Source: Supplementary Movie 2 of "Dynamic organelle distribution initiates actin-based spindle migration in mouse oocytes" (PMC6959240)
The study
The authors inject mRNA into mouse oocytes held before meiosis I, release them from arrest, and film them to test what the actin nucleator formin-2 (FMN2) does in spindle positioning. FMN2 is found both at the cell cortex and around the spindle.

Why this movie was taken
It belongs to a set of three (Movies 1-3) comparing control wild-type oocytes with oocytes expressing one of two FMN2 fragments, SLD (amino acids 275-734, localises around the spindle) or CLD (amino acids 1-135, localises at the cortex). The fragments were made to test the two FMN2 pools separately. No individual legend was available; the order in the text suggests this is the SLD oocyte, but this is not certain. Single panel: one oocyte in transmitted light (grey), chromosomes in magenta (the exact label is not stated for this movie). Confocal time-lapse; the printed clock runs from 00:00 to 03:00, read as h:min, 37 frames, so about 5 min apart. No scale bar; the paper gives an oocyte radius of about 35 µm.

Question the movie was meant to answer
What happens to the position and arrangement of the chromosomes within the oocyte over time when this FMN2 fragment is expressed?

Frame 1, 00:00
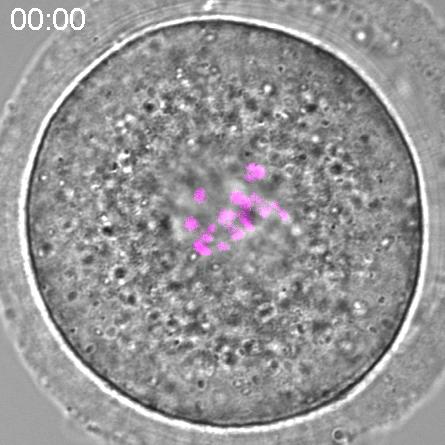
The cell is a fully grown mouse oocyte in its zona pellucida, starting its first meiotic division. This division is extremely asymmetric: the oocyte must discard half its homologous chromosomes in a small polar body while keeping nearly all its cytoplasm. Since the spindle assembles near the middle, it has to be carried to the cortex first. In mouse oocytes this transport depends on actin filaments, many nucleated by FMN2, rather than on astral microtubules. FMN2 sits both at the cortex and around the spindle. An expressed fragment, here probably the spindle-localising SLD, may displace or compete with endogenous FMN2 at one site, so chromosome position becomes a readout of what that pool contributes.

At present the oocyte is in early meiosis I, apparently prometaphase. The chromosomes are condensed into separate clumps, presumably bivalents, with no nuclear outline or nucleolus around them, so the nuclear envelope has probably already broken down. They spread over roughly 15–20 µm (using the 35 µm radius) and have not formed a metaphase plate. The smoother, granule-poor cytoplasm around them probably marks the assembling spindle, though microtubules are unlabelled. The group lies close to the cell centre, the cortex is smoothly round and no polar body is visible, so migration has yet to begin.

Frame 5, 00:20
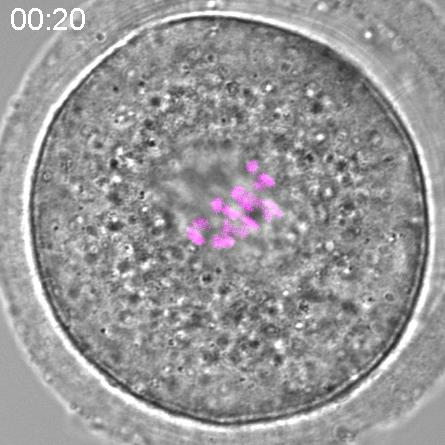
The bivalents are beginning to congress, drawing into a loose band about 18 µm long whose width falls from roughly 14 to 10 µm. The clearest mover, an outlier on one flank, travels roughly 3 µm inward over the 20 minutes and joins the edge of the group, while a compact clump at one end of the band resolves into separate bodies. Movement this slow and steady suggests that microtubules are sorting the bivalents. In other mouse oocyte work, acentriolar microtubule organising centres build the spindle, and chromosome arms are pushed to its equator before stable kinetochore attachments form.

The granule-poor zone is now clearer and faintly streaked on one face of the band, with at most a weak counterpart opposite. This probably reflects a bipolar spindle that excludes organelles, its axis lying across the band. The band is still ragged, so this remains prometaphase. The group stays near the cell centre, so alignment has begun without cortical migration; at this stage that does not yet imply an effect of the fragment.

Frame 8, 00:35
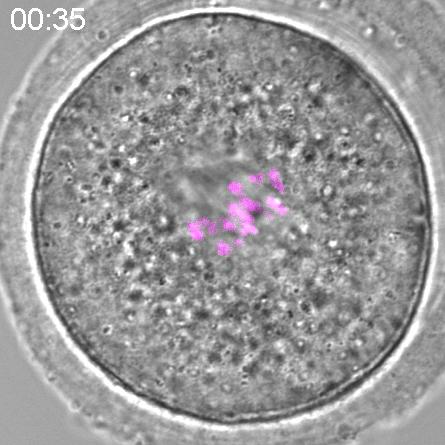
The bivalents keep jostling within the spindle but do not yet settle into a metaphase plate. The band is still loose, about 18–19 µm long and 10–11 µm wide. The bivalent at one tip of the band appears to move about 3 µm to join its neighbours within the first 5 minutes, although it could have left the focal plane. Elsewhere gaps open, and a clump on the far flank now lies more apart. Congression is therefore not a steady tightening: microtubules are probably still making and correcting kinetochore attachments, a process known to be prolonged in mouse meiosis I.

Several bodies, most clearly two at that same end, are elongated across the band, roughly parallel to the streaks in the granule-poor zone. This supports the inferred spindle axis and suggests that some homologous pairs are being pulled toward opposite poles, though kinetochores are not visible.

The group as a whole remains near the cell centre. Without a control at the matching stage, this cannot be called a migration delay caused by the fragment.

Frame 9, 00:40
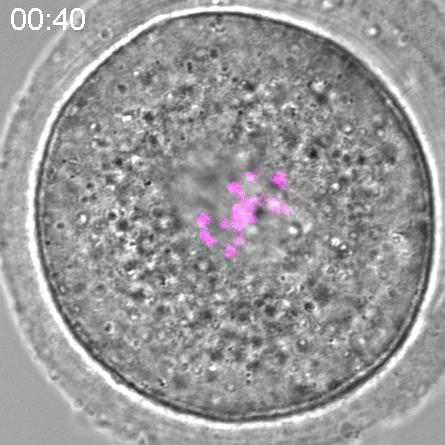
The spindle is still sorting the bivalents, which rearrange within the band without forming a plate. In five minutes the middle bodies pack into a denser clump. At the end that faces away from the elongated pairs noted earlier, one clump resolves into two bodies lined up roughly across the band, along the inferred spindle axis. A bivalent on the opposite side shifts 1–2 µm relative to the cell. Such local, uncoordinated moves fit microtubules still adjusting individual attachments, although slight rotation or focus change could contribute.

The surrounding granules have also reshuffled, so the cytoplasm is not static. In other mouse oocyte work, FMN2-dependent actin and myosin activity stirs organelles, but granules changing focus would look similar, so this does not tell us whether FMN2 activity is intact here.

The whole oocyte drifts by about 0.5 µm, and the chromosomes shift less than that. Relative to the cortex they remain near the centre, with no directed migration yet.

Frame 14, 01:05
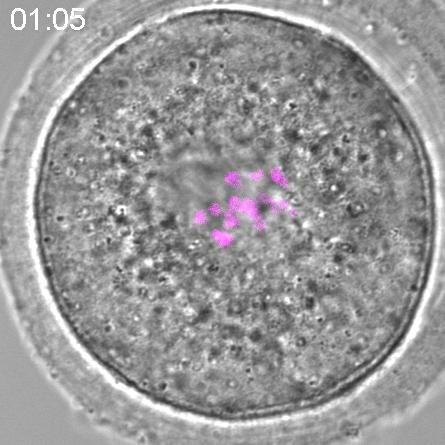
The spindle is still reshuffling bivalents after more than an hour, and alignment has slipped back: along the inferred spindle axis the group stays about 10–11 µm wide until 00:50, then spreads to about 13 µm. At one end of the group, the two bodies that lay one behind the other come apart: over about 10–15 minutes the outer one meets a bivalent moving in from the flank, some 2–3 µm, and by now the two form one compact clump. Their earlier line-up was therefore transient and is poor evidence for settled tension along the spindle axis.

The dense central clump has meanwhile opened into separate bodies, while three bivalents at the opposite end largely keep their places. The group is now a broad patch of roughly 17 by 13 µm rather than a narrowing band. Such partial, reversible clustering fits microtubules still remodelling chromosome attachments, though overlap in depth could mimic contact.

The granule-poor zone stays on one face of the chromosomes, with the opposite face still granular, so the spindle may be tilted. The group's centre shifts only about 1 µm, with no clear approach to the cortex.

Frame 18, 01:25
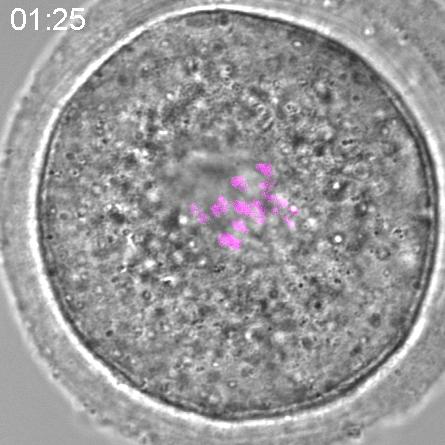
The bivalents are probably still adjusting their kinetochore attachments. At the end where three had held their places, the outermost moves inward by about 2–3 µm, mostly within 10 minutes, while the middle one sinks at least 2 µm deeper into the group. They then stay close together. At the other end, the compact clump stretches for 5–10 minutes and becomes compact again, which suggests bivalents loosely associating or pulling that does not last, though tumbling would look similar.

By the end, a few bodies are elongated in roughly the same direction, toward the granule-poor zone, which fits some bivalents under tension on a bipolar spindle. The outlying body on the flank is weaker evidence: it now looks like two faint bodies side by side. The opposite face remains granular, so a tilted spindle is still possible.

No tight plate forms: the group spans about 16 µm along the band and 14 µm across it, almost as wide as it is long. Its centre barely moves relative to the cortex, so sorting continues without migration. Whether that reflects the fragment still needs a stage-matched control.

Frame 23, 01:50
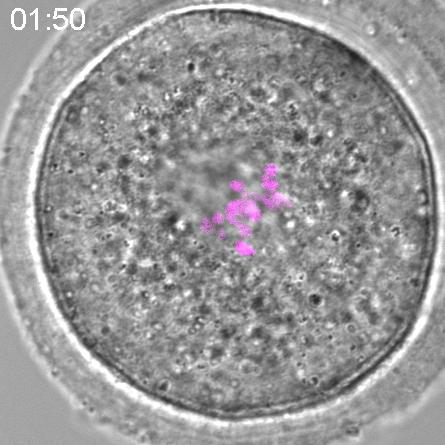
The spindle now appears to be gathering the bivalents toward its equator, the first net tightening in some time. Along the inferred spindle axis the group narrows from about 14 to 11 µm, while its length across the axis stays near 16 µm. Both sides contribute: the flank bodies beside the granule-poor zone end 2–3 µm further in after some back-and-forth, and the faint tail opposite shortens, mainly after 01:40. Microtubule-based congression probably drives this, although the tail could have left the focal plane.

At one end, the outermost bivalent swings into file with its neighbour along the band after 01:40. The centre packs densely, but faint bodies remain apart on the flank, so this is still not a firm metaphase plate.

The group's centre shifts less than 1 µm and stays near the cell centre: chromosome alignment is advancing without cortical migration.

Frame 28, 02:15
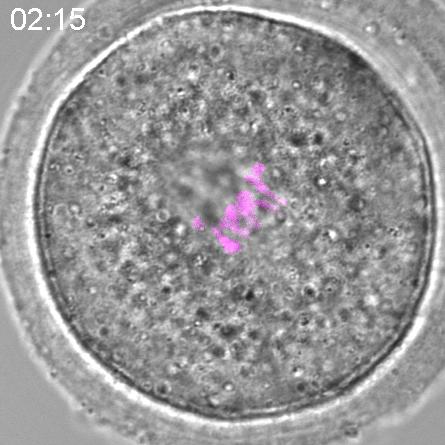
The spindle has gathered the bivalents into a tighter band, from about 11 to 9 µm along its inferred axis, and is now probably bi-orienting more of them, with homologous kinetochores pulled toward opposite poles. From about 02:05, bodies at both ends of the band become elongated in parallel, along the inferred spindle axis, and look so through 02:15. This coordination fits tension better than the earlier short-lived line-ups, but the evidence is modest: the longest streak, about 8 µm, may be two bivalents end to end, and the one at the opposite end may include a small neighbour that came into line with it.

Congression continues unevenly. The end bivalent shifts 2–3 µm into line with the band, and a flank body beside the granule-poor zone merges with the central mass after 02:10. Another stays out on that side and ends slightly farther away, so the plate is incomplete and this is late prometaphase at most.

The group drifts about 0.5 µm off-centre by 01:55–02:00 and then returns, ending a little nearer the cell centre than it began. Alignment is advancing without migration, which alone does not show that the fragment blocks transport.

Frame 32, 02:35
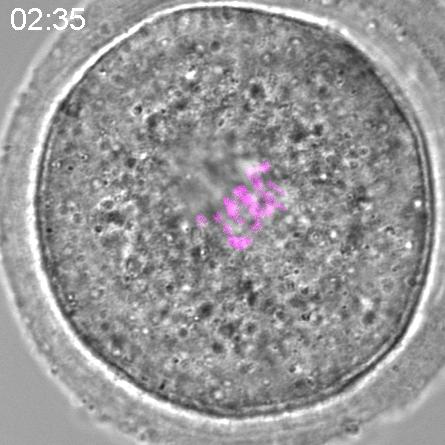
The spindle has not locked the bivalents into a plate; it is loosening part of the alignment gained earlier. The band is still tight at 02:25, about 8 µm along the inferred axis without the flank bodies, then within five minutes its packed centre opens and it widens to about 9 µm, while its length across the axis stays near 15 µm. The change is small, so slight rotation or focus change could open similar gaps, but kinetochore attachments are probably still turning over.

The parallel elongation only partly lasts. The longest streak splits by 02:20, so it was probably two bodies end to end. The bivalent at the other end shifts about 2 µm and now lies across the axis. A few bodies on the far flank remain elongated along it, matching the streaks in the granule-poor zone, so a bipolar spindle probably persists.

The lone bivalent stays out, and a second resolves between it and the mass. The group's centre shifts only about 1 µm, without clear migration toward the cortex. The oocyte surface meanwhile becomes angular at one place, forming a small corner between two flatter stretches by 02:30–02:35. It lies far from the chromosomes and no bud forms, so it is not a polar body; local contact with the zona or uneven cortical tension are possible causes.

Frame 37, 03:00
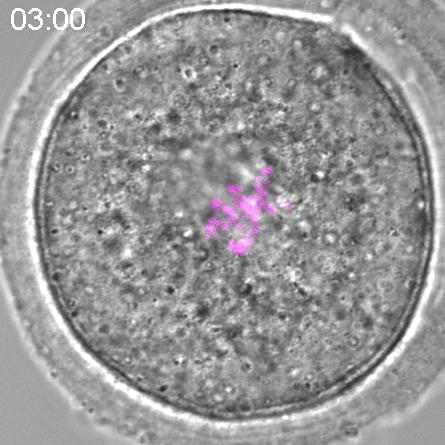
The spindle ends the movie still sorting bivalents: it recovers one stray but holds no metaphase plate. The long-isolated flank bivalent closes on its neighbour by 02:45. By 02:55 the pair lies against the main group, partly because the stray moves in by 1–2 µm and partly because neighbouring bodies spread toward it.

Several of those bodies now project 2–3 µm toward the granule-poor zone. From 02:50 a faint cluster also stands apart on the far flank, and the group ends about 11 µm wide along the inferred axis. Elongated bodies parallel to that axis suggest renewed poleward pulling, but they change between frames, and focus or rotation could contribute. The granule-poor zone also becomes less distinct, so the spindle may have tilted.

Over three hours the group makes no approach to the cortex: it starts about 2 µm from the cell centre and ends about 1 µm from it, with no polar body. In the two companion oocytes of this set, the chromosomes travel to about 14–15 µm off-centre within the same three clock hours. Failed or strongly delayed actin-driven transport is therefore the likelier reading here. Stage still matters, since spindles in other mouse oocytes reach the cortex 4–7 h after nuclear envelope breakdown (PMC6168559), and the stage at clock zero is not given.

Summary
A mouse oocyte entering meiosis I must align its bivalents on a spindle and carry that spindle to the cortex before discarding a small polar body. Microtubules do the sorting. In other work, FMN2-dependent actin around the spindle helps drive the transport (PMC11095938). Here the first task proceeds unevenly, and the second does not happen in three hours.

At 00:00 the condensed bivalents lie near the cell centre without a visible nuclear envelope. By 00:20 they form a loose band beside a granule-poor zone, probably the spindle, narrowing along the inferred spindle axis from about 14 to 10 µm. After 00:50 this first alignment slips, and by 01:25 the group is about 14 µm wide again. It then tightens to about 11 µm at 01:50 and 9 µm at 02:15–02:25. The packed centre opens again from 02:30. A stray bivalent rejoins by 02:55, yet bodies project from both sides at 03:00. The oocyte therefore probably remains in prometaphase, with incomplete or reversible attachments. No anaphase or polar body appears.

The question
With the fragment expressed, the chromosomes stay near the oocyte centre throughout: about 2 µm from it at 00:00, never more than about 3 µm, and about 1 µm at 03:00, against a 35 µm radius. They gather into a band but never hold a tight metaphase plate. Compare 00:00 and 03:00 for position, and 01:25, 02:15 and 03:00 for the temporary tightening.

The companion movies give the contrast. In Movie 1 the chromosomes go from about 2 to 15 µm off-centre over the same clock, and in Movie 3 from about 3 to 14 µm, mostly after the first hour or so. This oocyte is the only one of the three without migration, which supports blocked or strongly delayed transport. If this is the SLD fragment, as the order suggests, that fits a need for the FMN2 pool around the spindle.

The chromosomes in Movie 1 already form a narrower band at 00:00, so it may be at a later stage. Movie 3, however, migrates with a band at least as broad as this one's, so loose alignment alone need not prevent transport. The movie answers the descriptive question clearly in the imaged plane. Movement in depth is unseen, the identities of the three oocytes are inferred, and one example of each cannot prove cause.

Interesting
1. The bivalents' alignment is reversible twice: a first narrowing is lost between 00:50 and 01:25, and a second loosens slightly after 02:25. This could reflect attachment correction, normally prolonged in this division, or weakened spindle actin, which other work links to kinetochore fibres. A third possibility comes from oocytes with artificially softened cortex, which show both misaligned chromosomes and poor migration (PMC7125192). I am fairly sure of the first reversal, moderately sure of the second, and not of their cause. Three-dimensional imaging of kinetochores, microtubules, actin and myosin in control and fragment oocytes would test it.

2. The granule-poor zone is clearer on one side of the chromosomes from 00:20 onward, while the other side stays granular. The spindle may be tilted or unequal, or the chromosomes may sit off its equator. Confidence in the asymmetry is high, and low for its meaning. Labelled tubulin and spindle poles, imaged in depth, would distinguish these.

3. The oocyte surface becomes angular at one place: a small corner between two flatter stretches forms by 02:30–02:35 and remains to 03:00, while the overall outline is no less round than at the start. The cell may be pressing on or sticking to the zona, or cortical tension may differ locally. Confidence in the corner is high and in its cause low. Cortical actin and myosin imaging, with tension measurements, would test it.

